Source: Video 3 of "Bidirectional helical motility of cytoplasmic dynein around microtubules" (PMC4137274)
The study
The authors use purified proteins, not cells, to follow in three dimensions how yeast cytoplasmic dynein carries cargo. A microtubule is suspended as a bridge between two surface-fixed 2 µm polystyrene beads, so that its whole circumference is accessible.

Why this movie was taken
It is an example recording of a 0.5 µm cargo bead coated with several GST-Dyn331kD motors (tail-truncated yeast dynein, dimerised with GST), with 1 mM ATP. An optical trap places the bead on the bridge and is turned off once the bead binds and starts to move. Imaging is bright-field, single panel, at 100 ms per frame; the printed clock runs from 0.0 to 188.4 s. In this assay the bead's xy position is tracked and its height is read from the intensity of its centre, which increases as z goes from -250 to +250 nm. In related images the microtubule's fluorescence is superimposed; whether the faint line here is such an overlay is not stated. The scale bar length is not given.

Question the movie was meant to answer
What path does the cargo bead follow relative to the microtubule, along, across and in height, over time?

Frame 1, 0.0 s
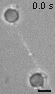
Several dynein motors on one small bead are about to be tested as a team on a microtubule they can approach from any side. Each GST-Dyn331kD motor is a pair of yeast dynein motor domains joined by GST. ATP binding and hydrolysis in the AAA+ ring drive cycles of microtubule release, linker swing and rebinding through the stalk. From other work, yeast dynein walks toward the minus end at roughly 100 nm/s (about 120 nm/s in gliding assays at 1 mM ATP, PMC4339881), with variable step sizes and frequent sideways and backward steps (PMC6783262). On a surface-bound microtubule, the glass would block a cargo from passing underneath. Here the two 2 µm beads hold the filament clear of it, so sideways stepping could carry the cargo around the lattice as well as along it.

The bridge is in place: a faint, straight line spans most of the roughly 8 µm gap between the anchor beads, as expected of a taut microtubule, although the line may be a fluorescence overlay. A small bright spot sits on it, nearer the lower anchor. Its size and position fit the 0.5 µm cargo, but a bright patch of the overlay could look similar; movement would decide. The microtubule near the upper anchor carries no obvious cargo. One frame cannot show whether motors are engaged, which end is minus, or the direction of travel.

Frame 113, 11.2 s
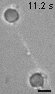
The dynein team is moving its cargo sideways at least as much as forward. The small spot changes position while the filament stays straight, so it is the cargo bead rather than a patch in an overlay. Facing the upper anchor, the bead first shifts to the right flank within about a second, nears the microtubule axis around 7 s, and lies on the left flank from 9.2 s. That swing is roughly 0.4–0.45 µm, most of the range available to a 0.5 µm bead circling the filament. Net progress toward the upper anchor is only about 0.2 µm, or 20 nm/s, suggesting that this is the minus-end direction.

Probably the motors step onto neighbouring protofilaments, carrying the bead around the lattice; Brownian swinging on flexible motor attachments may contribute. Its centre stays equally bright through the crossing and on the left flank, so it probably passed over the top and has not yet sunk. In companion recordings described as left-handed (kinesin-1, and these same motors) the bright bead crosses from left to right, and in one described as right-handed (monomeric dynein) from right to left, as here. This crossing is therefore in the right-handed sense, although the initial reversal means that it is not yet a continuous helix.

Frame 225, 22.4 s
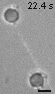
The dynein team keeps hauling the bead toward the upper anchor while apparently letting it sink beside the microtubule. From 11.2 to 20.4 s the cargo advances about 0.2 µm, roughly 20 nm/s, and stays on the left flank, so the large sideways swing has paused. Its centre remains bright until about 14.8 s, is dimmer from 16.8 s, flickers around 19–21 s, and has almost merged with the background by 22.4 s. Because centre intensity falls with height in this assay, the motors are probably carrying the bead around the left side and downward, perhaps toward the underside, a route that a glass-bound filament would block.

This supports a right–top–left–downward rotation, the sense shared with the companion right-handed recording and opposite to the left-handed ones. Detachment could also explain the disappearance; reappearance farther along the same microtubule would argue against it.

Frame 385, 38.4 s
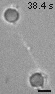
The dynein team carries its cargo underneath the microtubule and up the other side. The bead is bright again on the left flank at 25–28 s, so the 22.4 s fade was a transient dip and my suggestion of passage underneath then was premature. From about 29 to 34.5 s the bright spot is replaced by a faint dark one at or just right of the axis, as expected of a bead low in z. At 35.2 s the bead is bright again, about 0.2 µm out on the right flank, and it brightens further by 38.4 s, so the sequence is descent, crossing below and climb. Its return to the same filament, about 0.3 µm farther toward the upper anchor, argues against detachment.

With the earlier over-the-top crossing, this makes nearly one turn in the right-handed sense in about 30 s over roughly 0.7 µm. Biased sidestepping between protofilaments could produce it; following a lattice supertwist seems unlikely because such pitches are typically 6–8 µm (PMC7876049). The low bead is faint, so pivoting of the cargo on bound motors may account for part of the crossing.

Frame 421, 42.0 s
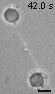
The dynein team pauses, then swings its cargo across the microtubule almost without forward progress. From 38.4 to 40.0 s the bead sits bright on the right flank; by 40.8 s it has crossed the axis, and at 42.0 s it is well to the left. It covers about 0.45 µm sideways but no more than 0.1 µm toward the upper anchor.

Because the bead stays bright through the crossing, it most likely passes over the top, as near 7–9 s. This second same-direction crossing, some 33 s and 0.7–0.8 µm later and with a dark, low passage between, strengthens the case for right-handed circling.

The bead's centre orbits at about 0.25–0.3 µm, so this swing is roughly a quarter turn or a little more, and motors at the lattice need shift only a few protofilaments. Stepping could therefore produce it, but the pause and sudden move also fit release of a strained motor, letting the bead pivot on those still bound.

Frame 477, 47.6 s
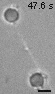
The dynein team creeps forward while its cargo rocks between the left flank and the top. The bead is near the axis at about 42.8 and 44 s, back on the left flank from 44.8 to 47.2 s, then closer to the axis again at 47.6 s. Each shift is about 0.1–0.2 µm, often within a second, while the bead gains nearly 0.1 µm toward the upper anchor, roughly 12–16 nm/s.

The bead's centre stays bright throughout, on the flank as well as near the axis, which fits an arc over the upper side rather than any dip underneath. The bead never returns to the right flank, so this is rocking within one side of the orbit and neither adds to nor undoes right-handed circling.

Motors at the lattice need shift only one or two protofilaments each way, so sidesteps in both directions would suffice. Bound motors may be holding one another back while the bead pivots on their attachments; stepping and thermal pivoting cannot be separated here.

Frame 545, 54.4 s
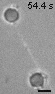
The dynein team keeps its cargo inching along the microtubule, then lets it roll down the left side and begin passing underneath. The bead shifts 0.1–0.15 µm from between the axis and the left flank back to the flank by roughly 49 s and advances about 0.1 µm by 51 s. Its centre then dims sharply, with brief recovery at 53.2 s, consistent with descent. By 54.4 s the bright spot has gone from the flank, and a dark spot near the axis, at nearly the same distance along, interrupts the filament line. A bead below the filament, with a darker centre, produces such a gap; in the companion kinesin and monomeric-dynein recordings the bead likewise turns dark on part of each turn.

The brighter patch just ahead was already present while the bead was separately visible, so it is part of the filament line rather than the bead. Because the dark spot lies where the bead was last seen, detachment and a sudden forward jump are both unlikely. The motors have changed the bead's angle around the lattice faster than they moved it forward, so the two movements are only loosely coupled. Reappearance on the right flank would support continued right-handed circling.

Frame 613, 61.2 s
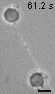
The dynein team hauls its cargo along beneath the microtubule at its usual pace, without yet carrying it up the right side. No bright bead returns on either flank through 61.2 s. Instead a dark spot stays on or just right of the axis in every view and deepens by 60–61.2 s, as expected of a bead low in z. A detached bead should diffuse away and a break in the filament should not move, so a dark spot that travels argues for an attached cargo. The bright patch just ahead stays put, so it belongs to the filament line.

The dark spot advances about 0.15–0.2 µm toward the upper anchor in 7 s, roughly 24 nm/s and as fast as the earlier runs. The motors therefore keep stepping forward with the cargo hanging below, while sideways progress nearly stops, perhaps because left and right sidesteps cancel or because the bead hangs on motors bound near the bottom. This long stay underneath would be impossible on a glass-bound filament, and it shows again that forward movement does not require circling.

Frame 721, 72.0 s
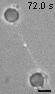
The dynein team carries its cargo out from beneath the microtubule, up its right side and over toward the top, the route predicted for right-handed circling. The dark spot lasts until about 63 s. The bead then flickers into view on the right flank at 63.6 and 65–66.4 s, turns dark again in between, and is steadily bright there from 68 to 70.4 s, about 0.2 µm out. By 71.6–72.0 s it is near the axis and still bright, as expected of a climb in z. The flicker suggests that the bead bobs through mid-height on its attachments before the motors hold it higher.

Having left the left flank near 52 s, turned dark near the axis and emerged on the right, the bead passed underneath. This second turn in the same sense strengthens the case for right-handed bias, despite the rocking in between. Forward progress is about 0.25–0.3 µm over the interval, near 25 nm/s, but nearly nothing during the final crossing. Probably net sidestepping in one direction resumed as motors holding one another back released, although pivoting could contribute to the last swing.

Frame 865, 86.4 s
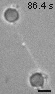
The dynein team rocks its cargo back and forth over the top of the microtubule, then resumes hauling it toward the upper anchor as it settles on the left flank. The bead stays near the axis until about 76.4 s, swings to the right flank by 77.2–78.4 s, crosses to the left flank by 80–81 s, is briefly right of the axis again near 83 s, and ends about 0.2 µm left. These swings reach 0.35–0.4 µm. From 72 to 81.6 s it advances only about 0.1 µm, then about 0.17 µm by 86.4 s, roughly 35 nm/s.

Its centre keeps the same brightness throughout, so the bead stays on the upper side and has not begun to descend. The net leftward shift continues the right-handed sense proposed earlier, but the swings both ways could be sidesteps in both directions or pivoting. Slow advance with wide rocking, followed by a faster run, fits motors that were opposing one another until release of a strained one let the others step forward.

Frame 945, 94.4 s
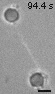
The dynein team moves little along the microtubule while its cargo slips down the left flank, probably toward the underside, in two dips. The bead moves about 0.1 µm further left by 87.6 s, almost vanishes at 89.2 s, then is back on the same flank from 90.4 to 93.2 s, dimmer than at 86.4 s, before fading again at 94.4 s. Loss of centre contrast fits a lower z. The quick return to the same place argues against detachment and makes a rapid full circuit unlikely, so the first fade was probably a rocking excursion.

The bead advances about 0.1 µm in 8 s, so the forward run in my last note was brief. Probably some bound motors hold the lattice while others sidestep or release, letting the bead pivot. This descent fits the right-handed route proposed earlier, but the last fade may also reverse; emergence on the right flank would support a third passage underneath.

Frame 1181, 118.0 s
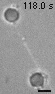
The dynein team carries its cargo beneath the microtubule a third time and lifts it up the right side, as the right-handed route predicted. The fade at 94.4 s first reverses: the bead is back on the left flank from 96 to about 99.6 s, flickering between bright and dim. It then disappears from about 100 to 106 s, leaving only weak darkening at or just right of the axis. From 106.4 s it re-emerges about 0.2 µm out on the right flank of the same filament, flickers until about 114 s and is bright and still on that flank at 118.0 s. The rising centre intensity fits a climb in z but not yet passage over the top.

The bead advances about 0.55 µm over the interval, near 24 nm/s, including about 0.2 µm (19 nm/s) while it climbs on the right, so forward and upward movement are coupled here.

Disappearance on the left followed by emergence on the right, without a bright crossing, fits passage underneath better than another rocking excursion. Three passages in the same sense, each with 0.6–0.9 µm of advance, suggest biased sidestepping by the bound motors rather than random pivoting alone.

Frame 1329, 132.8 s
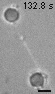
The dynein team rocks its cargo between the right flank and the top of the microtubule, not yet completing the over-the-top crossing that steady right-handed circling predicts. The bead climbs on the right flank, its centre brightening by about 120 s. It then shifts about 0.2 µm left to the axis by 125.6 s, returns right by 127.2 s, stays there until about 130.4 s and is back near the axis at 132.8 s.

It advances nearly 0.3 µm toward the upper anchor, roughly 19 nm/s overall. About 0.1 µm comes as the bead swings back right, so forward movement is not tied to leftward movement.

The bead is slightly dimmer and smeared when it nears the axis, but it remains far brighter than in any low phase, and similar modest dimming accompanies some earlier bright crossings. It is therefore most likely on the upper side, with pivoting during the exposure perhaps blurring it. Probably some motors hold the lattice while others release and rebind; sidesteps in both directions would look similar.

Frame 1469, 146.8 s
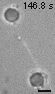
The dynein team eases its cargo from the top of the microtubule onto the left flank, slowly enough that sidestepping is a better explanation than one sudden pivot. The bead shifts leftward by about 0.2–0.25 µm in 14 s, most of it gradually between 133 and 144.4 s, with a slight hesitation near 142.0 s; earlier swings of this size took only a second or two. It also advances about 0.15 µm toward the upper anchor, roughly 11 nm/s, so the motors move it at least as far sideways as forward.

The bead stays bright throughout, slightly dim and broad near the axis and compact and brightest on the flank, and never darkens as it did in the low phases. That fits passage over the top, with brightness levelling off rather than peaking there; passage underneath, the opposite sense, is unlikely. Together with the right-flank position before it, this completes a fourth right-to-left crossing on the upper side, again in the right-handed sense. The slow pace and the broad image suggest that the bead wobbled on a few attachments while the motors worked round the lattice.

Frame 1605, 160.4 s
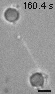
The dynein team parks its cargo on the left flank and creeps forward, with sideways circling largely suspended. The bead advances only about 0.1 µm toward the upper anchor in 13.6 s, under 10 nm/s, and shifts left by no more than about 0.05 µm, mostly by 160.4 s and barely above the jitter.

It lies roughly 0.2–0.25 µm from the axis, near the side of its possible orbit. There, a small rotation changes height much more than sideways position, so the fairly steady brightness of its centre is the better evidence that the motors are holding its angle. Right-handed circling would next predict dimming as the bead descends; that has not happened, and neither has a return over the top.

The lack of earlier wide swings suggests that several bound motors now restrain pivoting and slow one another, although balanced left and right sidesteps could also hold the angle. Slow forward movement without circling again shows that the two are only loosely coupled.

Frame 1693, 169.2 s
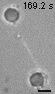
The dynein team keeps its cargo on the left flank and speeds up along the microtubule, still without circling. The bead gains roughly 0.15 µm toward the upper anchor in 8.8 s, about 16–19 nm/s, while its sideways position changes by no more than about 0.05 µm. This is about twice the previous interval's pace and close to the average of the recording so far.

The bead's centre dims briefly at 163.2 s and recovers by 164.0 s, then weakens modestly from about 167 s while remaining clearly visible at 169.2 s. The brief dip may be a wobble on flexible attachments; the later fall may be the start of the descent that right-handed circling would require, but it is small.

Together with the previous interval, the bead has held its side of the microtubule for over 20 s while advancing nearly 0.3 µm. Probably several bound motors brace it against pivoting, or their left and right sidesteps cancel while forward steps accumulate; the bead's position alone cannot separate these.

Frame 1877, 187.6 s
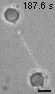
The dynein team ends its parked phase, letting the cargo sink toward the underside and then swinging it back up the same side. The bead advances about 0.4 µm toward the upper anchor, near 23 nm/s, mostly in one run of about 0.25 µm by 175 s and another after 185 s, with almost no progress between.

Its centre dims as it moves from the left flank toward the axis by 173.6 s, and stays dim and close to the axis until about 182 s. That is the descent from the left that right-handed circling predicts, though the bead never turns clearly dark, so it may have stopped short of the bottom. Instead of emerging on the right, it is back on the left flank by 183–184 s and bright there by 185.2 s, so the turn reversed. By 187.6 s the bead is bright, elongated and just right of the axis, probably swinging over the top, again against the earlier sense.

Release of a strained motor could explain both the last forward burst and the pivot, though sidesteps in the reverse direction would also work. The cargo's path so far is net travel toward one end, with several right-handed turns early on and stalls and reversals between and after them.

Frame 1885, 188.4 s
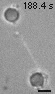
The dynein team reverses its last swing at once, throwing the cargo from just right of the microtubule axis to the left flank in 0.8 s. The bead moves about 0.3–0.35 µm sideways, passing near the axis at 188.0 s, and gains less than 0.1 µm toward the upper anchor. It stays bright and becomes compact, so it has probably not dropped low. The rightward swing was therefore brief rocking over the top, not a completed crossing.

This movement needs only a few protofilaments of sidestepping, but such a quick return fits pivoting on bound motors as a strained one releases.

The recording ends with the cargo still attached, roughly 3.7 µm along. Its path combines slow, uneven travel toward one end, probably the minus end, with three passages underneath, stalls and swings both ways. Completed turns all ran in the right-handed sense; the reversals were partial. The motors can apparently use the whole circumference without detaching their cargo.

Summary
A team of GST-Dyn331kD motors carries one bead along a suspended microtubule, using ATP hydrolysis to release, swing and rebind. Each motor can probably step to neighbouring protofilaments, so the team moves its cargo around the lattice as well as along it.

From start to finish the bead travels about 3.7 µm toward the upper anchor, near 20 nm/s. Averages over 40–60 s change little (about 18–23 nm/s), so the slow spells and bursts are mostly local.

The bead crosses over the top from the right flank to the left at about 7–9 s, and passes underneath at about 29–35, 53–63 and 100–106 s, reappearing each time on the right. During the first two passages the low bead is seen as a dark spot near the axis; the third is fainter. Further crossings over the top come at 40–42, 71–87 (with wide rocking) and 131–144 s. Rocking without a turn occurs at 42–48 and 123–133 s. From about 144 to 170 s the bead advances on the left flank without circling, sinks toward the underside at 174–182 s, climbs back up the same side and swings both ways. It is still attached at 188.4 s.

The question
The movie answers much of it. Along the microtubule the bead moves slowly and persistently toward one anchor (0.0, 42.0, 86.4, 146.8 and 188.4 s), probably the minus end, although polarity is unmarked. Across it, the bead visits both flanks, about 0.25 µm either side, with reversals (42–48, 72–84, 123–133, 184–188 s). In height, it is bright on crossing from right to left and dim or dark on returning, giving about three turns in the same sense, each over 0.6–0.9 µm and about 28–43 s. Companion recordings fix that sense: beads described as left-handed (kinesin-1, and this same motor) circulate the opposite way, and the bead described as right-handed (monomeric dynein) circulates this way. The path is therefore an irregular right-handed helix, with a slow, straight stretch and partial reversals late on. Left and right are as they appear in the image, which alone would suggest the wrong hand. Brightness levels off on the upper side, so height there is poorly resolved, and one bead cannot show how often these motors turn this way.

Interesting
1. The team moves at about 20 nm/s, whereas yeast dynein glides microtubules at about 120 nm/s (PMC4339881) and the companion bead with the same motor runs near 70 nm/s. Bound motors may be restraining one another: on nanoparticles carrying mammalian dynein, more motors gave lower speed (PMC8396316). The slow travel is clear, the cause uncertain. Lowering motor density on the bead should raise speed if mutual restraint is responsible.

2. Sideways and forward movement are loosely coupled: about 0.45 µm sideways with little advance at 40–42 s, normal advance while hanging underneath at 54–63 s, and advance on one flank at 147–169 s. A turn per 0.6–0.9 µm is also far shorter than lattice supertwists of 6–8 µm (PMC7876049). Both argue against simple tracking of a protofilament. The same motor gives left-handed turns in one recording and right-handed turns here, so its sideways bias is not fixed; in other work too, cytoplasmic dynein beads turn both ways, unlike axonemal outer-arm dynein (PMC9537190). What sets the direction for a given bead is unknown; following many beads, and the same bead on successive microtubules, would show whether it belongs to the arrangement of motors on the bead.

3. The bead swings across in about a second (40–42, 187.6–188.4 s) but drifts across over some 10 s at 133–144 s. The fast swings may be pivoting as a strained motor releases, the slow ones sidestepping. This is a guess. Lowering ATP should slow sidestepping, while comparing nucleotide-free motors, which stay bound without stepping, would show how much pivoting is thermal.

